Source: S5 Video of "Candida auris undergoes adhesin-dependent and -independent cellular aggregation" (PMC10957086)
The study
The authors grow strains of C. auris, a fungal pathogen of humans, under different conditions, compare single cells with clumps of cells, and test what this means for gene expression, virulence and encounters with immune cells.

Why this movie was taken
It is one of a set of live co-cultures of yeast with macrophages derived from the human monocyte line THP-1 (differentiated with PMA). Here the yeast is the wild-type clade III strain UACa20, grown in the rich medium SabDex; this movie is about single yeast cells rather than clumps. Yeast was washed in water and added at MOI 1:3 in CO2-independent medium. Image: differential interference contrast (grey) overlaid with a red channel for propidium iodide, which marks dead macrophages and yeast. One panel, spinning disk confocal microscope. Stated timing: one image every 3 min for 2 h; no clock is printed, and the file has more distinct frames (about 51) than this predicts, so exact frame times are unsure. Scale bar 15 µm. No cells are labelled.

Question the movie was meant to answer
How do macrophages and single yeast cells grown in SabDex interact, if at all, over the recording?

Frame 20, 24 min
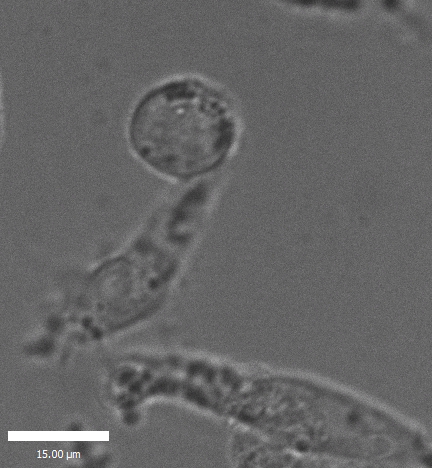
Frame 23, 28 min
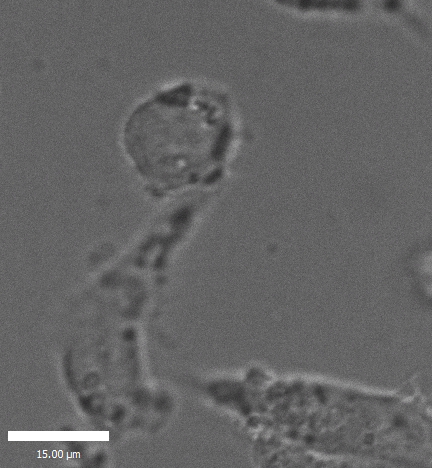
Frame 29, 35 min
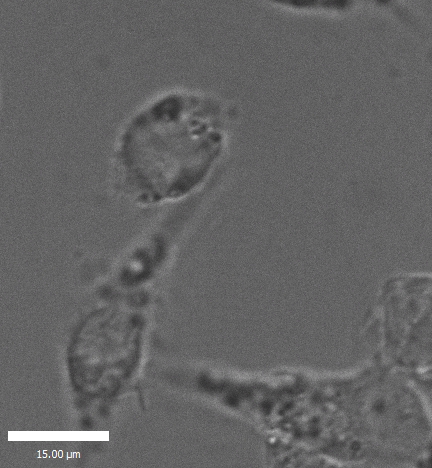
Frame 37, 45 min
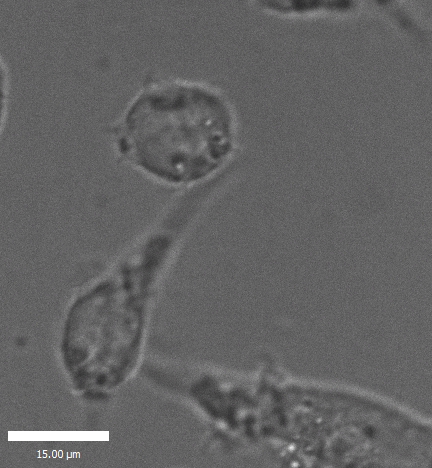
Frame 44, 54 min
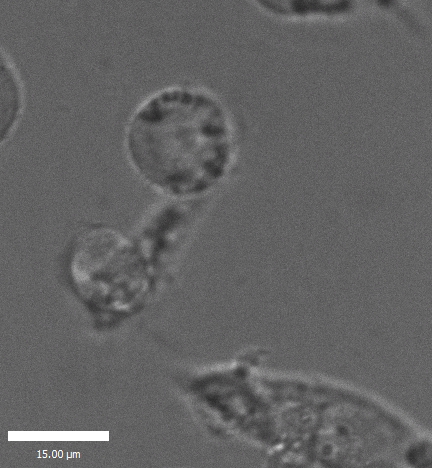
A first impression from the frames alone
A rounded body travels across, off and back over a flat sheet: one macrophage leaving its lamella, or two stacked, nested or fusing macrophages. Seen: from 24 to 35 min a smooth oval lies inside a wider, thinner outline. From 54 to 72 min a rounded body with a nearly complete border moves sideways off the sheet. The sheet keeps dark inclusions, and at 64-68 min also a closed angular outline with a rounded inner profile that could be a nucleus. The dark inclusions stay beside the partner for most of 24-76 min while the body roams. At 88-100 min the body's rounded border again crosses a pointed sheet; by 102-112 min only one outline remains. Inference: the summary prefers one cell, but a sheet with its own nucleus-like profile and static inclusions is awkward for that. Other readings are a cell riding on or inside another, fusion, engulfment of one by the other, or near-separation of a cytoplasm fragment. Which reading holds decides which cell ate the yeast chain and whether one cell fed twice.

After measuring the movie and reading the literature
Probably one shape-shifting macrophage, not two stacked cells
A white blood cell that looks like a ball moving across a separate flat sheet is most likely one cell whose thick body moves within and beyond its own thin edge before drawing back together, as crawling cells ordinarily do, although this film cannot rule out a second cell.

The test that would settle this, counting nuclei and membranes in depth, cannot be run: the movie has one transmitted-light plane and no nuclear or membrane label. The conclusion rests on one cell in one movie and is a judgement of likelihood.

The appearance is real. From f44 to f58 a rounded body and a flat sheet are seen touching in 8 of 8 distinct images. The body's centre moves about 13.5 um to the upper left by f54 and about 18 um back by f71, while the partner macrophage stays in place. Duplicate frames are exact copies and do not create it. Some of the description needs correcting. The outlines come and go, with near-single outlines at f33-37 and f59-61. The dark inclusions shift several micrometres as the tail shortens (rough tracking). The circle in the sheet is not proof of a nucleus, because a lone macrophage in S1 Video shows two such rings.

One macrophage with a lagging thin edge is the most likely reading (about 80%). Only one cell is visible beside the partner at f1-16. The sheet trails the body as it reaches left and again as it turns right to the yeast chain engulfed at f82. At f50 and f54 the body-sheet junction lacks the bright seam that marks contact with the partner (107 against 127, and 106 against 145 grey levels).

Some measurements do not agree. At f52 and f58 a dark line crosses the junction and the brightness test does not discriminate. The footprint is 102 um2 at f2 and 162 at the end, which would suit fusion if both were spheres; but it is already 157 at f4, one interval after f2, so area cannot stand for volume and cannot exclude fusion.

Two of four other movies show a body with a thin sheet, one cell each, clearly in S4 and weakly in S2. None shows the whole excursion.

The paper uses this movie for uptake of single yeast and does not discuss the behaviour; Fig 9 shows S3 and S4. The nearest work shows monocytes alternating between compact and fan shapes with sheets that reorient and resorb, and fly macrophages with a spherical cortical body beside a flat lamella. Fusion of macrophages around yeast is on record but not required here. What remains new is one more example. Its cause, the cytoplasmic continuity and which cell ate the early yeast are untested.

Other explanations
Two separate stacked or nested macrophages, about 7%: predicts two persistent outlines; near-single outlines at f33-37, f59-61 and f82-96 speak against, dark junction lines at f52 and f58 speak for. A cell hidden in z is not excluded.
Sheet belongs to the round partner, about 5%: both have dark inclusions and touch. Bright seam between them at f54 (145), weak at f52 (112), absent at f58 (106); against it, the sheet lies around the body at lower left at f67-80 and joins its outline by f82.
Fusion or engulfment of a second macrophage, about 5%: predicts a larger final cell. The 102 to 162 um2 comparison (f2 to f96) fits; the 154-176 to 162 comparison (f4-16 to f96) does not. No second cell is seen to arrive.
Near-detached cytoplasm fragment, about 3%: the sheet touches the body in 8 of 8 images at f44-58 and is nearly merged at f59-61.
Artefact: focus blurs f23-27 and changes border sharpness, but shifts of 13-18 um are not drift, since the partner stays in place.

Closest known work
Nearest: PMC4848558 (passages read). Human monocytes switch between compact, fan and comma shapes with planar sheets that are remodelled, reoriented and resorbed; 2D views do not predict 3D form; its abstract recalls that RhoA/RhoB-lacking macrophages have faster cell bodies but poor tail retraction. Same: compact body with a moving or lagging sheet in one cell. Differs: blood monocytes, chemoattractant, no fungus. Left as new: only one more example, in a THP-1 macrophage with C. auris; no new principle.
PMC11802916 (passages read): fly macrophages have a spherical cortex-bound body distinct from a flat lamella, which can explain a near-complete border inside one cell. Differs: species, embryo.
PMC3808352 (passages read): poor tail retraction in filamin-A-null neutrophils. Differs: mutant, neutrophil.
PMC13503823 (passages read): endo-lysosomes at the rear of migrating T cells; inclusion identity is unknown here.
PMC1988836 (passages read): macrophages fuse and transfer Cryptococcus; precedent for the fusion rival.
PMC3430961 (abstract only): multinuclear macrophages after failed division with C. albicans hyphae.

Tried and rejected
Counting nuclei from DIC rings: rejected, a lone S1 cell shows two. Seam brightness: favours one cell in 2 of 4 images, does not discriminate in 2 of 4. Footprint as volume: rejected, it changes from 102 to 157 um2 within one interval. Dark-pixel tracking: used only for f29-48, as it later mixes with the body edge. Duplicates and PI: no effect on the finding. Not runnable: nuclear or membrane labelling, z-stack.

